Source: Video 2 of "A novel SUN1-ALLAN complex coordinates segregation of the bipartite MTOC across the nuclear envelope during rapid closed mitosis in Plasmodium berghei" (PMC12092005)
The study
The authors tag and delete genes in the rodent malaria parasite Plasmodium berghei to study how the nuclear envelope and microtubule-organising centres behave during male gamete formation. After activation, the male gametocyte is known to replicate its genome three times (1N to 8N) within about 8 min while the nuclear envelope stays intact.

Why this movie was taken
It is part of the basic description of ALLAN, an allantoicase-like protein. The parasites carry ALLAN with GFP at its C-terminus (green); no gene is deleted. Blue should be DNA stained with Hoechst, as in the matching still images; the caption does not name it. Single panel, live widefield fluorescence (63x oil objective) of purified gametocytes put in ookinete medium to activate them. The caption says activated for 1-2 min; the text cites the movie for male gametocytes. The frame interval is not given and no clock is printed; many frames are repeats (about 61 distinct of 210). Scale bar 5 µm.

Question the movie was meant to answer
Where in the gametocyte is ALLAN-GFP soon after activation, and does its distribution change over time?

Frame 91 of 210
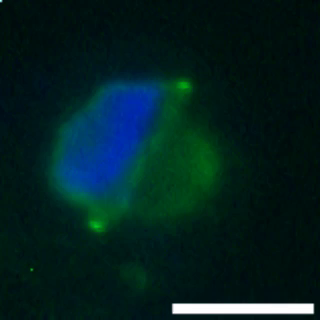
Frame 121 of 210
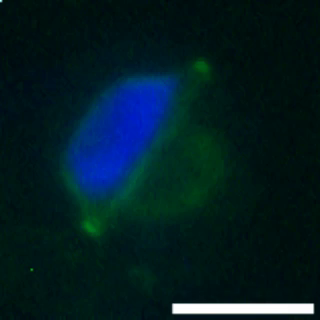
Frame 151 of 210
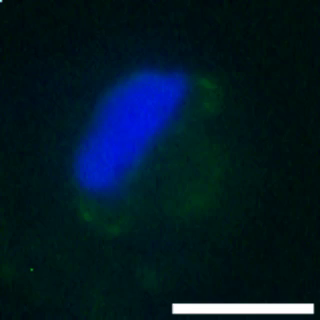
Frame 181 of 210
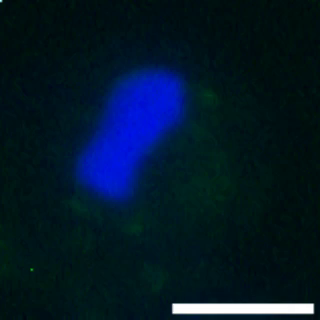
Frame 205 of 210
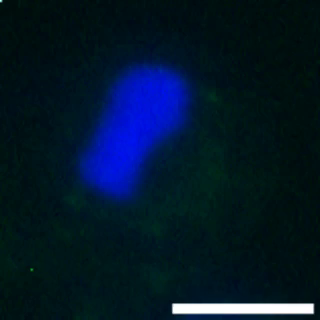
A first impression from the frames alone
The two poles of one nucleus split in sequence and along different axes. Seen: the lower ALLAN focus stretches into a bar and resolves into two spots by about frames 140-146. The upper focus becomes a hook or double spot slightly later, by about frames 146-151. The lower pair lies about 80 degrees to the old pole axis, while the upper pair looks more oblique, roughly 40 degrees, so the two new axes are not parallel in projection. Known: later rounds in this cell type are reported as not synchronous. Inference: in one shared nucleoplasm each MTOC may license and orient its next separation locally rather than by a nucleus-wide signal, and non-parallel axes could keep neighbouring spindles from colliding.

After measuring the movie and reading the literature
Two poles of one nucleus split again, unequally
In the one malaria male cell filmed, both ends of the nucleus split their pole marker in two, visibly later and less far at one end and along a different line in the flat image; uneven second divisions in one nucleus were already described, and a single-plane movie cannot show whether the order or the directions truly differ.

The tests that would settle this claim, 3D imaging of many cells with a spindle or basal-body marker, cannot be run here. There is one cell in one plane, and no second ALLAN movie. What follows describes that one cell.

After the first division of its poles, the nucleus carries an ALLAN focus at each end of an elongated DNA mass. The file holds 35 distinct images; other frames are repeats. The lower focus stretches into a bar, shows two peaks from image 127, and opens from 0.46 µm to 1.6 µm by 163. The upper focus gains a second spot clearly at 145 and 151, weakly at 163, about 0.7-0.8 µm away; it is then lost. Compared with unsplit images of the same poles, the second peak stands out at 127 below and at 145 above. By eye, or by matching separation, the lag is only one image.

Is the order real? In-focus companions planted at the upper pole would have been found, but blurred ones would have been missed at 139, and green fades throughout. A faint early companion at 127-133 lies on the later track yet is no stronger, relative to the main spot, than envelope texture in unsplit images. So a lag is seen, but a zero lag with one dim daughter is not excluded. If images were 5 s apart, as in a sister study, it would be at most about 15 s; the source gives no interval.

Are the axes different? In projection, yes: the pairs lie 53-64 degrees apart at 145-163, with ranges that exclude parallel. Against the first spindle axis they read 78-89 and 35-38 degrees, but against the current pole axis only 70-85 and 42-46. Equal lengths with tilt would not make the upper pair perpendicular, if the old axis is in plane (inference). Yet in both readable stills of the paper, Fig 6D and 6E, the two pairs look roughly parallel. The oblique axis may be peculiar to this cell or view.

Uneven division inside one nucleus is known: ARK2 cycles were 'often asynchronous' within the same nucleus, and NDC80 cycles non-synchronous. Fig 6E itself pictures one long and one short spindle in one nucleus, without comment in the passages read.

Local licensing, local orientation and collision avoidance are untested. I read this as ordinary second-round pole separation with modest asynchrony, tilt or both: one more example of a known behaviour, with a different marker. Only the projected angle was not found measured in print.

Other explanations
1. Each pole licenses and orients its own division: untested; no perturbation, spindle marker or pole-age marker. A nucleus-wide signal with variable response predicts the same lag. Probability 0.15 as the cause.
2. Lag from focus/brightness only. For: single plane, blurred companions missed. Against: main upper spot stays sharp. 0.45.
3. Angle difference from projection or nuclear shape. For: upper pole moves during splitting; measuring against the current axis reduces the contrast; in 2 of 2 ALLAN stills where pairs can be assigned by eye (Fig 6D, 6E) the two pairs look roughly parallel. Against: mutual angle in projection excludes parallel at 145-163; equal pair length with tilt would still leave the upper pair about 50-56 deg from the old axis, if that axis is in plane. 0.5.
4. Upper second spot is an envelope fold. For: the envelope makes a loop there. Against: discrete peak at 145 and 151 above all unsplit images. 0.2.
5. Noise or compression. Lower 0.03; upper 0.1.

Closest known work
Nearest: PMC10499817 (opened by keyword), ARK2/EB1 live imaging: cycles were 'often asynchronous with respect to similar events within the same nucleus'. Same: uneven timing inside one nucleus. Differs: spindle markers. Left as new: one ALLAN example, and a projected angle between the two new pairs.
PMC7340582 (opened): NDC80 bridge-and-split 'repeated twice, although non-synchronously'; kinetochore marker.
PMC9098390 (opened): SAS4 tetrads each split again into doublets by 4-5 min; movies at 1 frame per 5 s on the same microscope; basal-body side, no lag or angle in the passages read.
PMC8789139 (opened): two spindles of mitosis II at 3-5 min; no orientation statement found.
PMC10199041, PMC12222016 (opened by keyword): nothing relevant found.
PMC12092005 (source, opened).

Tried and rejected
Two-Gaussian fits for the moment of splitting: unsplit frames already gain 1.3-1.8 fold from the envelope slope, so they could not time the upper split. My first reading that a faint upper companion at 127-133 shows simultaneous onset: withdrawn, because its peak ratio lies within the unsplit range. Following the upper pair past 163: second spot lost, a bar at 187 seen in one image only. Older or brighter pole first: pole age cannot be read. Control boxes for false peaks partly contained a bright non-cell feature and were dropped. Video 1 as replicate: marker unsuitable.

